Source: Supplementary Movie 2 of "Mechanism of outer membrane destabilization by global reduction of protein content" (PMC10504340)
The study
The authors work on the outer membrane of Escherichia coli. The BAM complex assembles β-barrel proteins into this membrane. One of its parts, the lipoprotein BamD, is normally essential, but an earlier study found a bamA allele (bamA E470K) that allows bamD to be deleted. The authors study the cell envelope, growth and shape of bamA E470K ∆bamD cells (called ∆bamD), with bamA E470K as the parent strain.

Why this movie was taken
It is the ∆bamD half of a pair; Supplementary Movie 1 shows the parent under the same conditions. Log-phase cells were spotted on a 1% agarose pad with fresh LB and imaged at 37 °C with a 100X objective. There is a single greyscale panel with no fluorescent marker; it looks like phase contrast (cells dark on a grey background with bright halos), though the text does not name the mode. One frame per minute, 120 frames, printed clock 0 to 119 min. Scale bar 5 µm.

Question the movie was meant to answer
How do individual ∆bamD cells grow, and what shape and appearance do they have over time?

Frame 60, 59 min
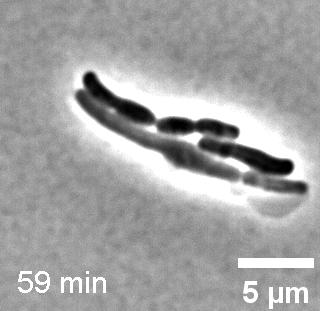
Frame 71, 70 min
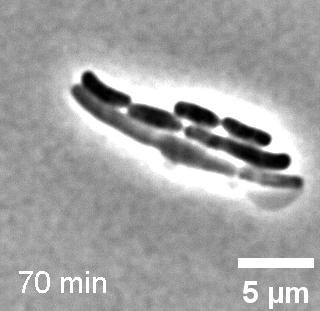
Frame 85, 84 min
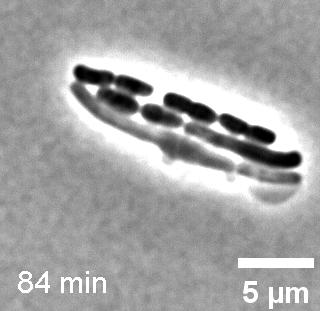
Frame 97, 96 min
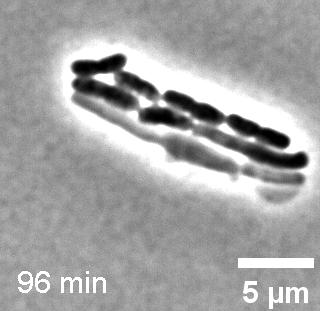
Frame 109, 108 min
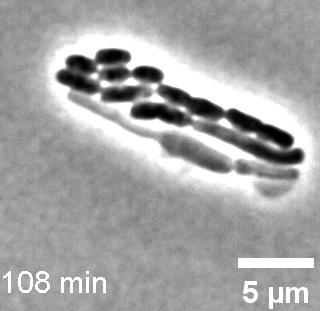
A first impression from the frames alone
One half of a cell pales for about an hour while the other half stays dark. Seen: the half toward the newer pole lightens progressively from about 59 min, while the old-pole half remains dark and the cell stalls near 8 µm without a clear outer septum. Established: in an open cytoplasm small molecules and most proteins mix over a few micrometres in seconds to minutes, so a difference in density should not last an hour. Inference: the cell may contain a cryptic septum, with inner membrane and wall closed and the outer membrane not constricted, so that one compartment leaks and its sibling compartment survives. Retraction of the cytoplasm from a long periplasmic space, a thinner pale half, or optical paling between neighbours are alternatives.

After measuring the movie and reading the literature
Half-pale bacterium stops growing and shrinks as one
One bacterium with a weakened outer wall looked pale in one half and dark in the other for about an hour, but the pale half was still growing at first and then both halves stopped and shrank together, which fits a slowly dying single cell better than a hidden wall protecting one half.

The first reader saw a cell whose newer half pales while the older half stays dark, and suggested a hidden septum shielding one compartment. This is one cell. The contrast is real, 101/87/51/14/8 from new to old pole at frame 96, but its course was misread.

What cannot be tested comes first. Without a membrane dye, GFP bleaching or a periplasmic marker, no septum can be shown or excluded, and turgor loss and leakage are inferences.

The cell does not stall at 59 min. It lengthens from 6.53 to 8.10 um over frames 60-83, and with a dark band as landmark the paling side grows 1.17%/min against 0.80%/min for the dark side. A compartment emptying through a leak would not be expected to grow (inference). Crowding probably contributes: a neighbour swings alongside at this time, and a flanked growing parent cell also pales. But optics is not the whole account, because by frame 76 the half-to-half difference, 0.29, exceeds all 10 segmented parent cell-frames, maximum 0.13, though that sample has few flanked cells.

At frames 83-85 the new half steps from grey 55 to 80, mottling vanishes and growth ends, with no matching loss in a neighbour or the background. Then the old-pole segment shortens by 17% and a pale segment by 12%, at similar rates, and both lose darkness. The dark half, whose early fading is hidden by clipping at black, does not behave as a surviving sibling.

In the same movie the one cell with an unmistakable bleb, at frame 47, shows a comparable gradient, 94/117/102/72/44 at frame 60. Uneven fading thus occurs in a certainly lysed cell. It is an imperfect match: that cell shortened only about 6%, the focal cell has no visible bleb, and each had a weaker gradient beforehand.

The paper prints this movie only to 60 min and says some cells lyse; the event here falls later. It reports outer-membrane-first rupture in spent medium and strong shrinkage of this strain on plasmolysis. Growth arrest with shrinkage on permeabilisation is known from LL-37 (PMC5509375).

My reading, at about 60%, is a single dying dbamD cell that fades unevenly, with crowding optics added. A septum with one surviving half is unlikely (8%); a septum with both halves failing is neither needed nor excluded (10%). New-pole-first fading in 2 of 2 scored dying cells of one colony is a weak lead, confounded with crowding.

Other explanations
1. Cryptic septum, one half leaks and the other survives (about 8%). For: long asymmetry; dark band and pale waist 4-6 um from the old pole before f83; the step is much larger in the pale half. Against: the pale side grew until f83; the dark side stopped and contracted too; after f86 the transition is graded; 1 of 1 openly lysed cell shows a like gradient.
2. Septum present but both compartments fail within minutes (about 10%). Fits growth and contraction; nothing requires it and nothing excludes it.
3. Optics throughout (about 12%). For: late paling of the dark half follows its upper flank darkening, 214 (f90) to 117 (f108). Against: at f78-84 the flanks are unchanged (194/243 to 190/240), yet the step, arrest and contraction occur; asymmetry exceeds the parent range.
4. Cytoplasm retracted from a long periplasmic space (about 5%). For: tip plasmolysis occurs in other envelope mutants (PMC8386018). Against: the pale half is grey and mottled and grew. Untested without markers.
5. Remaining about 5%: other causes such as tilt or local thinning. Global focus or display change: rejected.

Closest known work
Nearest: PMC10504340 (source, opened): same strain, same movie, lysis on pads and two-step rupture. Left over: the uneven, new-pole-first paling of a cell after 60 min.
PMC5509375 (opened): with LL-37, outer-membrane permeabilisation almost always coincides with moderate shrinkage of length, and inner-membrane permeabilisation with more. Same: arrest plus shrinkage as envelope failure. Differs: peptide and fluorescence, no half-pale cells in the passages read.
PMC8372035 (opened): beta-lactam bulging and explosive lysis; differs in cause and speed.
PMC8386018 (opened): tip plasmolysis in mlaE nlpI mutants by electron microscopy; differs, a periplasmic gap.
Not opened, search opening only: PMC6988830 names halo and shade-off as phase-contrast artefacts. Searches for half-cell lysis and cryptic septa returned no match.

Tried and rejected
First tracing run failed on a numerical error, rewritten in a check. Total length after f92 dropped (end merges with neighbour). Old-pole grey level not used alone (clipped at 0). Shared step in neighbour or background: not found. Flank brightness as sole cause: fails at f83-85. Parent asymmetry as full explanation of the growing phase: came out against (max 0.13 of 10 cell-frames versus 0.29 at f76); segmentation kept few and mostly isolated or large cells, so flanked cells are under-sampled and the hand-traced cell (about 0.3 between end quintiles) was missed. The same detector did flag the lysed sister (0.28 and 0.30), so it can find a known case. Sister contraction as a lysis signature: only about 6%. Earlier claim that phase A is mostly optical was narrowed accordingly. The third half-pale cell and the hand-traced Movie 1 cell rest on three frames each.

